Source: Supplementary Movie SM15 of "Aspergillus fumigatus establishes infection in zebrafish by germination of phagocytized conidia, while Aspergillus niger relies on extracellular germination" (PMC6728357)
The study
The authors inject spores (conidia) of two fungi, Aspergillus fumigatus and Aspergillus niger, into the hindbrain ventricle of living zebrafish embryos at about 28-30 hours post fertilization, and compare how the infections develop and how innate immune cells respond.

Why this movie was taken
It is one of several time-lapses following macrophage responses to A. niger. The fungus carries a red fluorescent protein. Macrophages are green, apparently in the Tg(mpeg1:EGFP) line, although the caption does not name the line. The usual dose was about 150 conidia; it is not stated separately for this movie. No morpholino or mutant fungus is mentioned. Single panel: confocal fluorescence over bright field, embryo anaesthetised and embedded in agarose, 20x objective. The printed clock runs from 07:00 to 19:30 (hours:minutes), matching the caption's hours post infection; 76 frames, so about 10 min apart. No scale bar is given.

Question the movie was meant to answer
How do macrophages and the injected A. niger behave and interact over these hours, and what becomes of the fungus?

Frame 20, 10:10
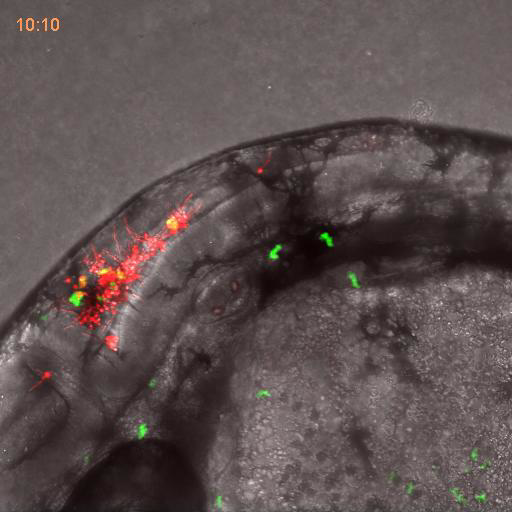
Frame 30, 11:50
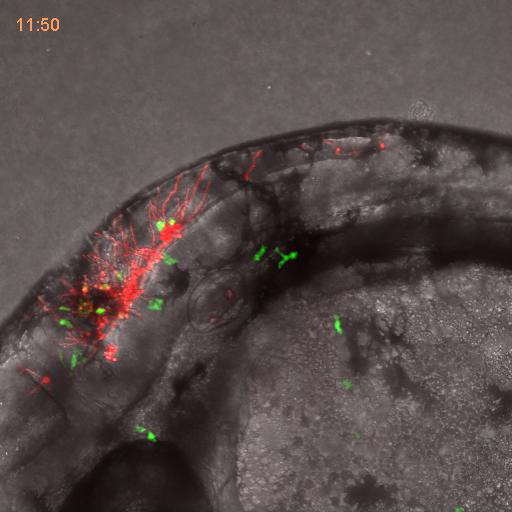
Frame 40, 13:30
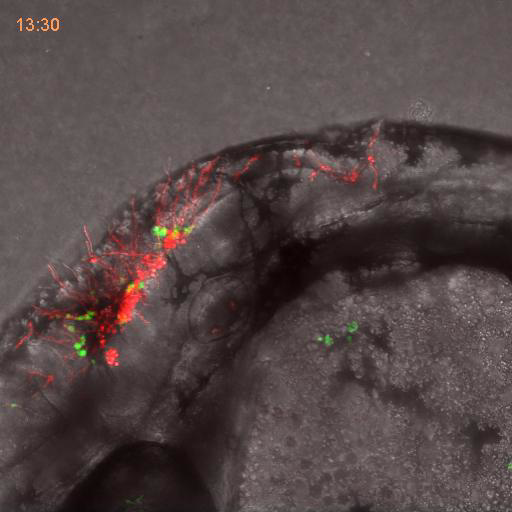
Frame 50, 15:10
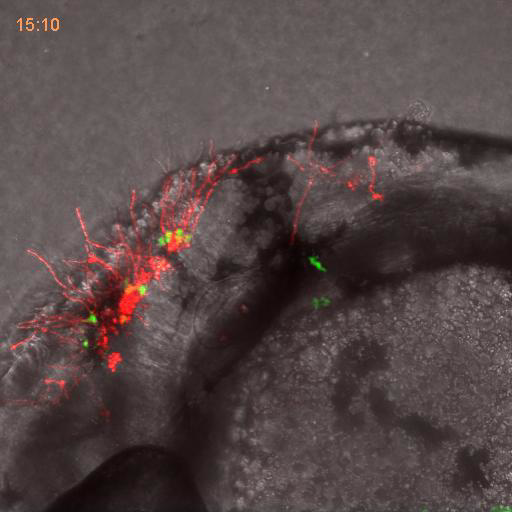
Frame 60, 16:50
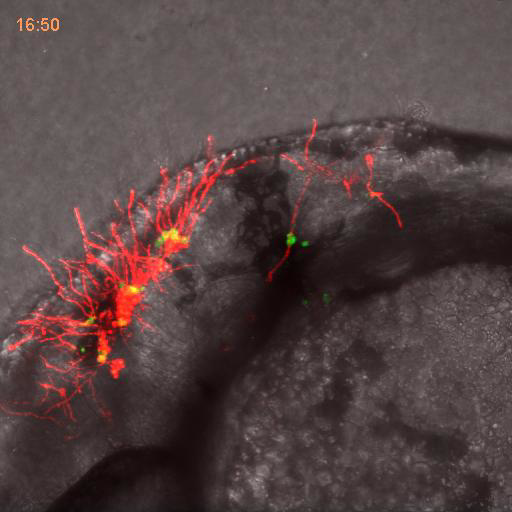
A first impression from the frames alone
One conidial clump stays spore-like for about ten hours while neighbours germinate. Frames: the clump remains a tight cluster of round bodies from first germination (08:40) until a short hypha emerges at about 18:50-19:00. Adjacent conidia in the same ventricle form long hyphae. It carries little EGFP itself, though a macrophage body sits close to it from about 16:10. A filament touching its edge from about 17:00 may belong to a neighbour. Inference: restraint by unlabelled neutrophils, crowding-dependent self-inhibition, a different tissue compartment, or low viability. Late outgrowth argues that not every spore was dead. A dormant reservoir within an otherwise synchronous infection would matter for clearance and relapse.

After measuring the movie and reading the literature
A fungal spore clump that sprouts hours late
In one infected zebrafish embryo, one tight clump of Aspergillus niger spores shows no visible shoot for roughly seven to ten hours after spores nearby sprout, and then one spore at its edge puts out a short thread; late-sprouting spores are already known in this fungus, and what delayed this clump was not tested.

First, what could not be tested. The movie has no neutrophil label, z-stack or viability marker, so why this clump lags is unknown. It is one clump in one embryo, and no other viewed movie repeats the full pattern (0 of 4).

What is seen: many injected A. niger spores have visible filaments between about 09:30 and 11:30 (by eye, not counted). One compact group at the ventral end of the hindbrain ventricle does not. It stays a single cluster drifting with the tissue, with round beads at its edge and no resolved germ tube up to about 16:00. From 18:30 its lowest bead tapers, and at 19:00 it appears as a separate round head with a tail that lengthens over the last 20 minutes. So at least one spore was alive; the fate of the rest is unknown.

Three corrections to the first reading. The delay is 7 to 10 hours, because a filament joins the clump's edge from about 16:10 and its origin cannot be told. Dormancy is not shown: clump area rises about 2.3-fold, compatible with slow swelling, but brightness rises too and single spores were not measured. Saturated red could hide short tubes inside.

What held it back? Macrophage EGFP is absent while the lag develops; a weak signal appears after about 16:50 and may be spill-over from a nearby macrophage. An unlabelled phagocyte remains possible and would fit the paper, where 7.3% of A. niger conidia were free at 7 hours and germination was seen only from free ones. Crowding alone fits poorly, because packed clusters here and in SM14 germinate early. Two of four movies show part of the pattern. In SM2 the ventral-tip clump sprouts at about 14-15 h although neutrophils visit it. In SM10, a pu.1 morphant, the tip cluster sprouts about 3-4 h after arrowed spores, a shorter lag; its one round body without a tube did not swell measurably. The authors call SM10 germination nearly simultaneous, which counts against wide spread.

I favour ordinary spread in germination time with some local influence (about 45%) over an unlabelled phagocyte (about 30%). The paper neither mentions nor plots this clump; its germination plot uses first events only. Figures 4, 6 and 7 were opened; 1, 2, 3 and 5 were not. The nearest paper opened, PMC9363317, reports heterogeneous germination in A. niger N402 in vitro. What remains new is one late clump in a living embryo. A reservoir relevant to relapse is not shown.

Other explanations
1. The clump is inside one unlabelled phagocyte (neutrophil, or macrophage with weak EGFP), about 30%, untested. For: early size of about 10-15 px (12-18 um at an assumed 1.2 um/px) fits one loaded cell; it stays cohesive; 92.7% of A. niger conidia were phagocytosed at 7 HPI and germination was seen only from free ones; weak EGFP excess after frame 60. Against: no EGFP excess while the lag develops; the late excess may be spill-over or crosstalk; in SM2 neutrophils visit the tip clump from about 11 h and filaments still emerge at 14-15 h, though that does not exclude restraint before then.
2. Local niche or crowding self-inhibition, about 15%, untested. For: tip clusters are late in SM2 and SM10. Against: the denser main mass here and packed clusters in SM14 germinate early, so crowding alone does not explain it.
3. Germination missed because of saturation, overlap or depth, about 10%. For: saturated red and the unresolved filament from 16:10. Against: edge beads look clean for hours. Depth could not be tested because the movie gives only one projected view.
4. All clump spores dead and the hypha from a neighbour: under 5%; the tapered bead can be followed from the clump frame by frame.

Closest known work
Nearest: PMC9363317 (passages opened): conidia of A. niger N402 differ in swelling and germ-tube formation within one population, in vitro. Left as new: one late clump of A. niger in one living embryo, cause unknown. Others: PMC9973262 (passages opened), ungerminated A. niger spores in cores of large microcolonies, in culture. PMC4821987 (abstract and introduction passages opened), A. niger germination is delayed with epithelial cells and reduced by neutrophils, cell culture. PMC6091969 (passages opened), macrophage clusters inhibit A. fumigatus germination in zebrafish; other species, and no EGFP-positive cell is seen to enclose this clump. PMC10863406 (not opened; opening of abstract in search), macrophages can inhibit spore germination of A. fumigatus.

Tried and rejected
Repeated-frame check: none flagged. Fixed red threshold for area understates early area over bright tissue, so half-maximum was used; the tracker lost the clump in several frames. EGFP test: nothing before frame 50, weak and undecided afterwards, with the yellow macrophage cluster as positive control. Filament direction from 16:10: unresolved. SM10 round body: noisy track, area falling, no swelling claimed. Automated front search for a growth reference mixed hyphae and was not used. Search for a self-inhibitor acting on A. niger in a host: none found. Not done: per-spore germination times, spore count, single-bead diameters, viewing SM11.

